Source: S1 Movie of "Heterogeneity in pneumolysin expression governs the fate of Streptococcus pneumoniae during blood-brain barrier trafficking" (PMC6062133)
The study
The authors infect cultured human brain microvascular endothelial cells (hBMECs), a model of the blood-brain barrier, with S. pneumoniae and ask how the pore-forming toxin pneumolysin affects what happens to the bacteria inside the cells.

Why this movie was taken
It is one of the live recordings used to follow individual bacteria in galectin-8-marked compartments. Bacteria are wild type (pneumolysin-expressing) and constitutively express tRFP (red). The hBMECs stably express YFP-Gal8 (shown green); galectin-8 is a cytosolic protein that binds glycans exposed on the luminal side of damaged vacuoles. Extracellular bacteria were killed with antibiotics before imaging. Panels, left to right: merged, tRFP-SPN, YFP-Gal8. A white arrowhead marks the site being followed. Spinning disc confocal, 63x oil, one frame every 5 min; the printed clock runs from 0 to 235 min, with imaging starting at 3 h post infection. Whether frames are single planes or projections is not stated. Scale bar 2 µm.

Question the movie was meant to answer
What happens over time to the marked bacterium and to the galectin-8 signal at that site?

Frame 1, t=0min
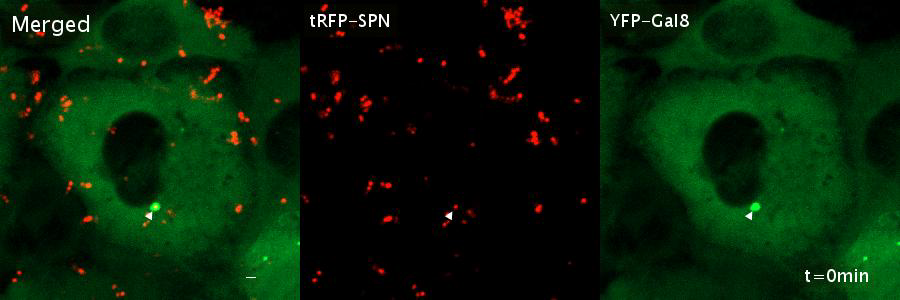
Brain microvascular endothelial cells form the blood-brain barrier, and here they have taken up pneumococci into membrane-bound vacuoles. The sugars on the inner face of a vacuole are normally hidden from the cytosol. Pneumolysin can perforate cholesterol-containing membranes, and if the damage is large enough, cytosolic galectin-8 enters and binds those sugars. In other infections, galectin-8 recruits the autophagy receptor NDP52, which can direct a damaged compartment to degradation. The movie asks whether a bacterium in such a compartment persists, is destroyed or escapes, and whether the galectin coat lasts as long as it does.

At 3 h post infection, the marked vacuole beside the nucleus is already breached: YFP-Gal8 is concentrated in a compact coat around a small tRFP-positive core, so the bacterium is still there and the rupture predates filming. Elsewhere in this cell YFP-Gal8 is mostly diffuse in the cytosol and depleted from the nucleus, leaving a large reserve unbound. Most other bacteria, single or clustered, carry no coat. They may sit in intact or only mildly damaged vacuoles, may have lost an earlier coat or left the vacuole, or may be killed bacteria still on the surface; one frame cannot separate these. A neighbouring cell also has small galectin-8 puncta, so damage is sparse but not unique to this site.

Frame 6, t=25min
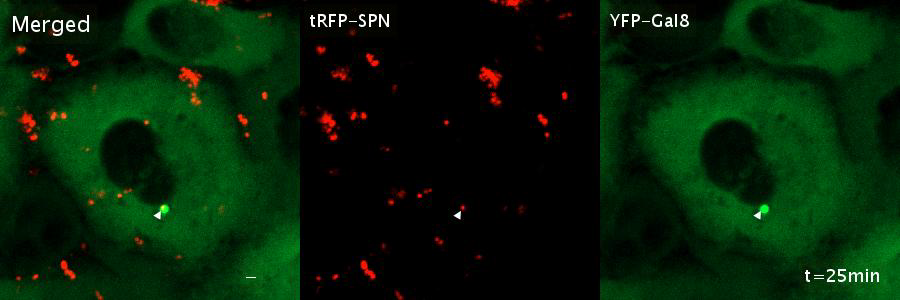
The breached vacuole neither resolves nor loses its bacterium during these 25 minutes. YFP-Gal8 stays concentrated beside the nucleus at every time point, and a small tRFP core stays with it, so luminal glycans probably remain exposed on damaged membrane around or against the pneumococcus. Any membrane repair or autophagic clearance has not yet removed the coat, but without an LC3 or acidity marker we cannot tell whether autophagy has begun. Small changes in coat outline and core position reverse between frames and do not indicate escape. Retained tRFP shows that the bacterium has not been fully degraded, not that it is alive.

The uncoated bacteria behave differently: they rearrange widely every 5 minutes, and one cluster lies next to the marked vacuole at 10 min without gaining galectin-8. Pneumococci are non-motile, so intact vacuoles may be carrying some along microtubules, while others are probably killed bacteria loosely attached to or drifting over the cells.

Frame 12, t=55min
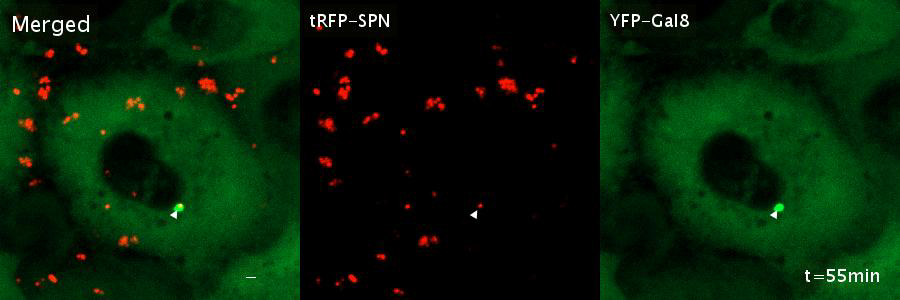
The damaged compartment still holds its bacterium 55 minutes into filming. A small tRFP core stays with the YFP-Gal8 signal at every time point, and the coat shows no sustained fading, so exposed luminal glycans probably remain available and neither degradation nor loss of the coat has gone to completion. The coat turns uneven at times and the core now sits toward one side, but they have not separated, so this is not evidence of escape.

The compartment moves about 3 µm, mostly after 45 min, yet remains beside the nucleus, whose adjacent lobe extends in the same direction. The reshaping nucleus and surrounding cytoplasm therefore probably carry it along, although short microtubule-driven transport is possible. Uncoated bacteria continue to rearrange, and none visibly acquires a lasting coat. Even with diffuse YFP-Gal8 still plentiful, recruitment stays local, as expected if exposed glycans rather than galectin supply limit it.

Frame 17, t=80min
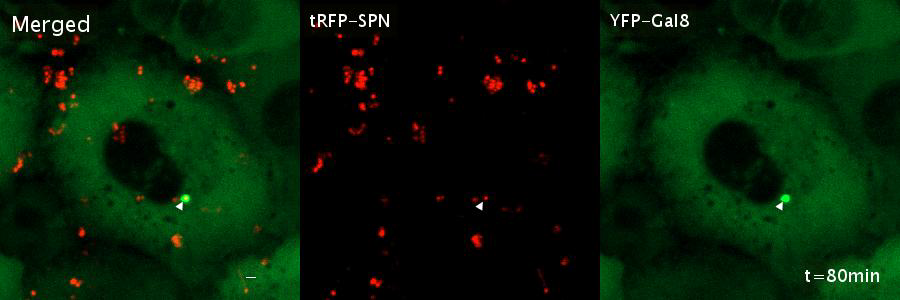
The breached vacuole persists through another 25 minutes. The YFP-Gal8 coat stays compact and bright and looks rounder by 80 min than when it was uneven, with a small tRFP core still in contact. Membrane carrying exposed glycans therefore probably still encloses or touches the bacterium, which has been neither freed nor fully degraded. The compartment moves gradually by about 2 µm in step with the adjacent nuclear lobe, supporting passive carriage with the cell body over independent transport.

At 80 min a second, dimmer tRFP spot lies about 2 µm away without galectin-8. It is probably a passing bacterium; the core remains in the coat, and one frame cannot show release or division.

The bright clusters rearrange across much of the cell between frames, some overlapping the nucleus, which favours killed bacteria loosely attached or drifting above it over vacuolar transport. A small uncoated spot recurring by the nucleus is a better candidate for an internalized bacterium, although its location remains unproven.

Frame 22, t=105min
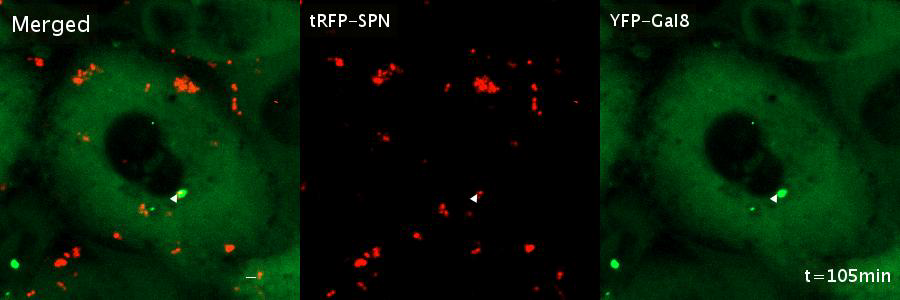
The marked vacuole remains breached and occupied, while more membranes in the field become exposed to galectin-8. YFP-Gal8 stays bright beside the nucleus, and its coat becomes less round and more elongated after 80 min. The compartment may be deforming, fusing or folding its damaged membrane, but the small tRFP core stays in contact, so there is still no release or complete degradation. A dimmer, uncoated tRFP spot recurs 2–3 µm away at 95 and 100 min, so the spot at 80 min may be a lingering neighbour rather than a passing bacterium.

From 85 min, a neighbouring cell has a bright, lasting galectin-8 body about 2 µm across without clear tRFP. From 90 min, the followed cell also has small puncta near the nucleus, mostly separate from bacteria and brighter than the faint, brief ones it showed at 0–15 and 45 min. These may be damaged endosomes or lysosomes, membrane remnants, or compartments whose bacterium has left or lost fluorescence. The abrupt appearance could mean new damage, but movement into focus would look similar, and the neighbour's body lies at the margin of the field and may have moved into view. Galectin-8 thus reports exposed glycans, not bacterial presence.

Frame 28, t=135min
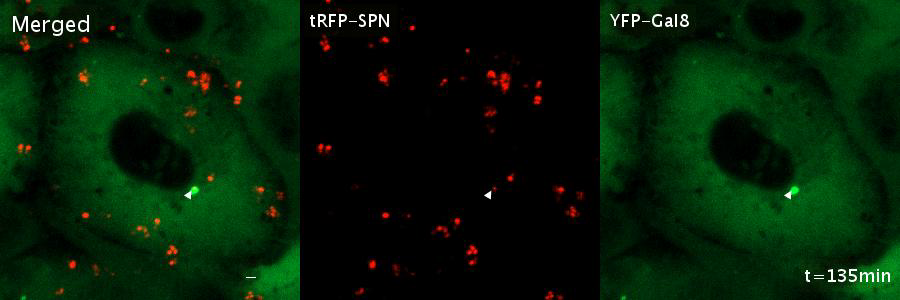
The breached vacuole persists, but its bacterium may be starting to lose signal. YFP-Gal8 remains a bright, compact coat travelling with the nuclear edge, so exposed glycans are still present. The tRFP core stays in contact with it at every time point, yet from about 115 min its signal averages roughly a third lower than before, with a partial recovery at 130 min. Other bacteria show no matching drop at these times, so general bleaching is an unlikely explanation; early degradation or tilting of the bacterium out of focus could explain it, and the recovery fits the second. An uncoated tRFP spot recurs 3–5 µm away from 115 min, but the retained core argues against escape of that bacterium.

The followed cell's small galectin-8 puncta near the nucleus are gone by 115 min, consistent with limited damage being repaired or cleared, or with movement out of focus; one faint punctum without tRFP lies near the cell's far margin from about 120 min. The neighbour's galectin-8 body does not disappear: it drifts steadily outward and by 135 min is only partly within view, so its damage signal lasts at least 50 minutes.

One small uncoated pair holds its position while the clusters rearrange, so it is either firmly attached or internalized in a vacuole without detectable damage.

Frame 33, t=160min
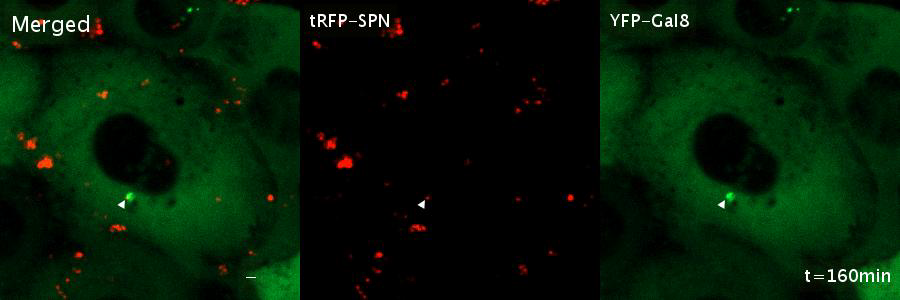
The marked site stays damaged, but a break in continuity at 160 min makes it uncertain that the same compartment is being followed. Until 155 min the galectin-8-marked vacuole remains at the tip of the nuclear lobe with a dim tRFP core, its coat becoming somewhat smaller. Within the next frame interval the marked structure lies about 13 µm away along the nuclear edge, while the nucleus shifts only about 2.5 µm, so carriage with the nucleus cannot explain it. Motor-driven transport along microtubules, known for damaged vacuoles and autophagosomes in other cells, is possible. But cytoplasmic texture also changes abruptly in this cell and in a neighbour in the same step, and round, galectin-excluding bodies come into view around the nucleus. That points to a changed focal plane, or a longer real interval than 5 min, so a second damaged compartment may have come into view as the first left it.

The faint tRFP core is about as bright before and after the jump, and no coat remains at the old site, which favour one compartment; the coat is larger and more elongated at 160 min than at 155 min, which does not. The core stays dim without disappearing, so slow degradation and defocus both remain possible, and escape is still not seen.

A different neighbouring cell shows galectin-8 puncta from about 135–140 min, forming a bright group at its nucleus by 160 min without clear tRFP inside. Its membranes are being damaged or are moving into focus.

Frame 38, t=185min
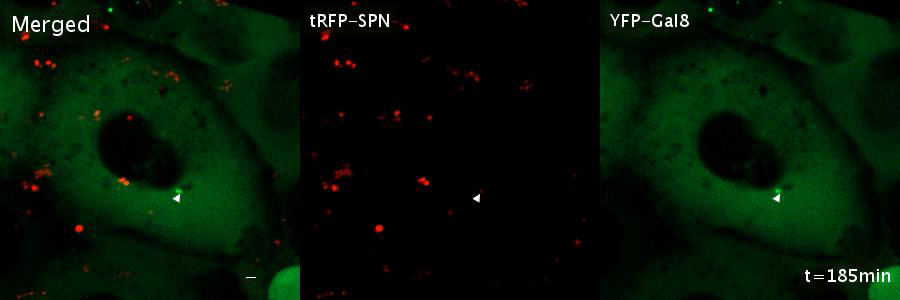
A galectin-8-marked compartment is present at every time point, but by 185 min it is much reduced and may not be the one seen 5 minutes earlier. Between 160 and 175 min the marked structure moves about 7 µm stepwise along and slightly away from the nuclear edge, then comes back about 3 µm by 180 min. Steps of this size while the nucleus hardly moves suggest two-way motor transport, probably by dynein and kinesin on microtubules, although the field is not fully stable between 160 and 165 min.

At 185 min the signal lies about 13 µm away at the tip of the nuclear lobe, roughly 2 µm from where the compartment sat relative to the nucleus at 155 min. Cytoplasmic texture again changes abruptly in two cells in that step, so a changed focal plane or a longer real interval is likely. The original compartment may therefore have stayed at the lobe tip, out of focus, while a second one was in view from 160 to 180 min. Only one coat is visible at any time, so a single travelling compartment also remains possible, and no transport speed can be taken from the jump.

A faint tRFP core accompanies the coat through 180 min and is barely detectable at 185 min, when YFP-Gal8 is about half as strong. Uncoated bacteria also look dimmer from 165 to 180 min, so focus contributes and loss by degradation cannot yet be separated from it. At 185 min a bright uncoated pair lies within 3 µm of the site just left; it is brighter than the faint core and is probably a passing pair, but the gap prevents excluding release from that coat.

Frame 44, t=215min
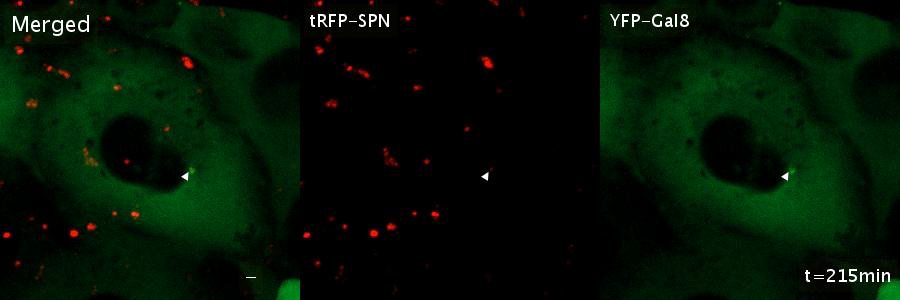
The galectin-8-marked compartment persists in a reduced state, with its bacterial signal almost gone but not fully lost. YFP-Gal8 remains at the nuclear lobe at every time point, though small, falling from about 2.4 to about 1.8 times the neighbouring cytosol. A faint tRFP speck recurs with it, so the near-disappearance at 185 min was not complete loss. Uncoated bacteria, which had dimmed from 165 to 185 min, are bright again by 200–210 min while this core is not, so a field-wide focus change or general bleaching cannot explain its loss alone. Slow degradation of bacterium and coated membrane is probable, but the compartment itself could still lie partly out of focus, and no departing bacterium is seen.

The compartment stays below the lobe tip until 200 min, then moves onto its flank, about 4 µm relative to the nucleus, slips back about 2 µm at 210 min and returns by 215 min. This is much more confined than the earlier jumps and could reflect short motor-driven steps or local cytoplasmic movement.

A small uncoated tRFP spot, probably one bacterium, shifts about 5 µm across the opposite nuclear edge between 200 and 210 min. It gains no galectin-8, so its movement alone does not signal membrane damage.

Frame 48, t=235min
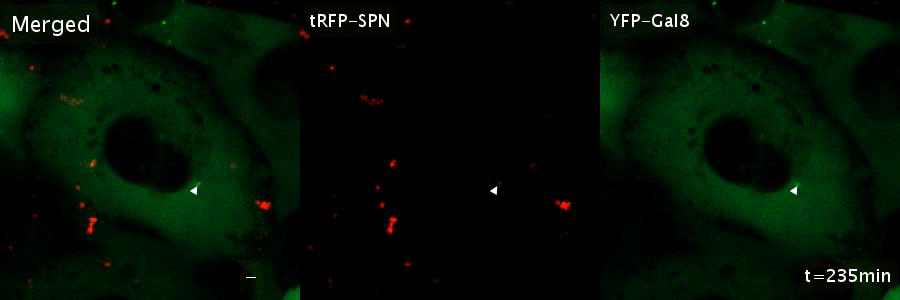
The damaged compartment survives to the end of filming, almost 7 h after infection, with its bacterium reduced to a trace. Its galectin-8 signal has levelled off: YFP-Gal8 stays small and about 1.8 times the surrounding cytosol from 215 to 235 min, with no rebound and no complete loss. At 235 min the coat looks dimmer and drawn out, but the cytosolic YFP-Gal8 is dimmer too. A residue of membrane with exposed glycans therefore probably remains. The compartment keeps to the flank of the nuclear lobe until 230 min, then slips about 2 µm toward its tip. tRFP is barely detectable, with a faint speck still beside the coat at 235 min, while uncoated bacteria elsewhere stay bright.

Over the whole movie, galectin-8-marked membrane and tRFP stay together for hours; the bacterial signal dims from about 2 h and is nearly lost by 185 min, with no clear escape. The best explanation is slow degradation in a persistently damaged vacuole, probably through autophagy, but without LC3, acidity or viability markers neither killing nor the route is shown. The 13 µm jumps at 160 and 185 min coincide with abrupt changes across the field, so two compartments may have been followed.

Neighbouring cells again show galectin-8 puncta without clear tRFP, so sporadic membrane damage continues.

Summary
Brain endothelial cells hold internalized pneumococci in vacuoles whose luminal sugars are normally hidden from the cytosol. When pneumolysin damages the membrane enough, cytosolic galectin-8 binds those sugars and, in other infections, recruits autophagy receptors. Here the marked vacuole is already breached at 0 min (3 h post infection), with a compact YFP-Gal8 coat around a tRFP core. Coat and bacterium stay together beside the nucleus for over two and a half hours, moving slowly with its lobe. The core dims by about a third from 115–135 min, to about half by 150–155 min. At 160 and 185 min the marked structure jumps about 13 µm and back, but cytoplasmic texture changes abruptly in more than one cell in the same steps, so a changed focal plane or longer interval, and a second compartment, are as plausible as transport. From 185 min the coat is much smaller and tRFP barely detectable. The coat then settles at about 1.8 times the cytosolic level until 235 min, with a faint tRFP speck beside it. Most other bacteria never gain galectin-8, so recruitment remains local although diffuse galectin-8 is plentiful.

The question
The movie answers this partly. The marked bacterium remains with galectin-8-positive membrane for hours (0, 55 and 135 min), then loses nearly all its tRFP (185 and 235 min), while the galectin-8 signal shrinks late and persists as a remnant. No bright bacterium is clearly seen leaving the coat or multiplying. Slow degradation of the bacterium inside a persistently damaged vacuole, together with much of the coated membrane, fits best. The contrast with the companion escape movie supports this: there the coat vanishes within about 10 min while the bacterium stays bright and uncoated before fading. Uncoated bacteria regain brightness after 185 min and this core does not, so general bleaching cannot explain its loss alone. Partial defocus and the identity gaps at 160 and 185 min prevent certainty. The frames cannot show the initial rupture, bacterial death, acidification or autophagy. Some pneumococci in these cells are reported to stay for long periods in autophagosomes that do not acidify (PMC7669544), so hours of persistence do not by themselves mean killing.

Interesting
1. The marked structure is displaced by about 13 µm at 160 and at 185 min, and moves 7 µm in smaller steps between. The small steps could be dynein/kinesin transport of a damaged vacuole or autophagosome. Confidence is low for the large jumps, because the whole field changes with them, and moderate for the steps between. Image z-stacks every 10–20 s with labelled microtubules, with and without nocodazole or dynein inhibition.

2. Galectin-8 puncta without clear tRFP appear in the followed cell, faintly at 0–15 and 45 min and brighter at 90–110 min, and in at least three neighbours; one neighbour's body lasts at least 50 min before leaving the field. They could be endosomes or lysosomes damaged by pneumolysin, or remnants of bacterial vacuoles. I am fairly confident that they occur, but not of their origin. Compare pneumolysin-deficient bacteria and uninfected cells, with LAMP1 and EEA1 markers.

3. Small, round, galectin-excluding bodies around the followed cell's nucleus are more numerous at 185 and 235 min than at 0 min, but the rise is not steady: they are also frequent at 65–95 min, fewer until 155 min, then numerous again from about 165 min. They could be swollen endosomes, macropinosomes or lipid droplets, reflecting toxin stress, membrane repair or imaging stress. Confidence is low, since the later rise follows the field-wide change at 160 min. Test with dextran uptake, a lipid dye and uninfected imaged controls.

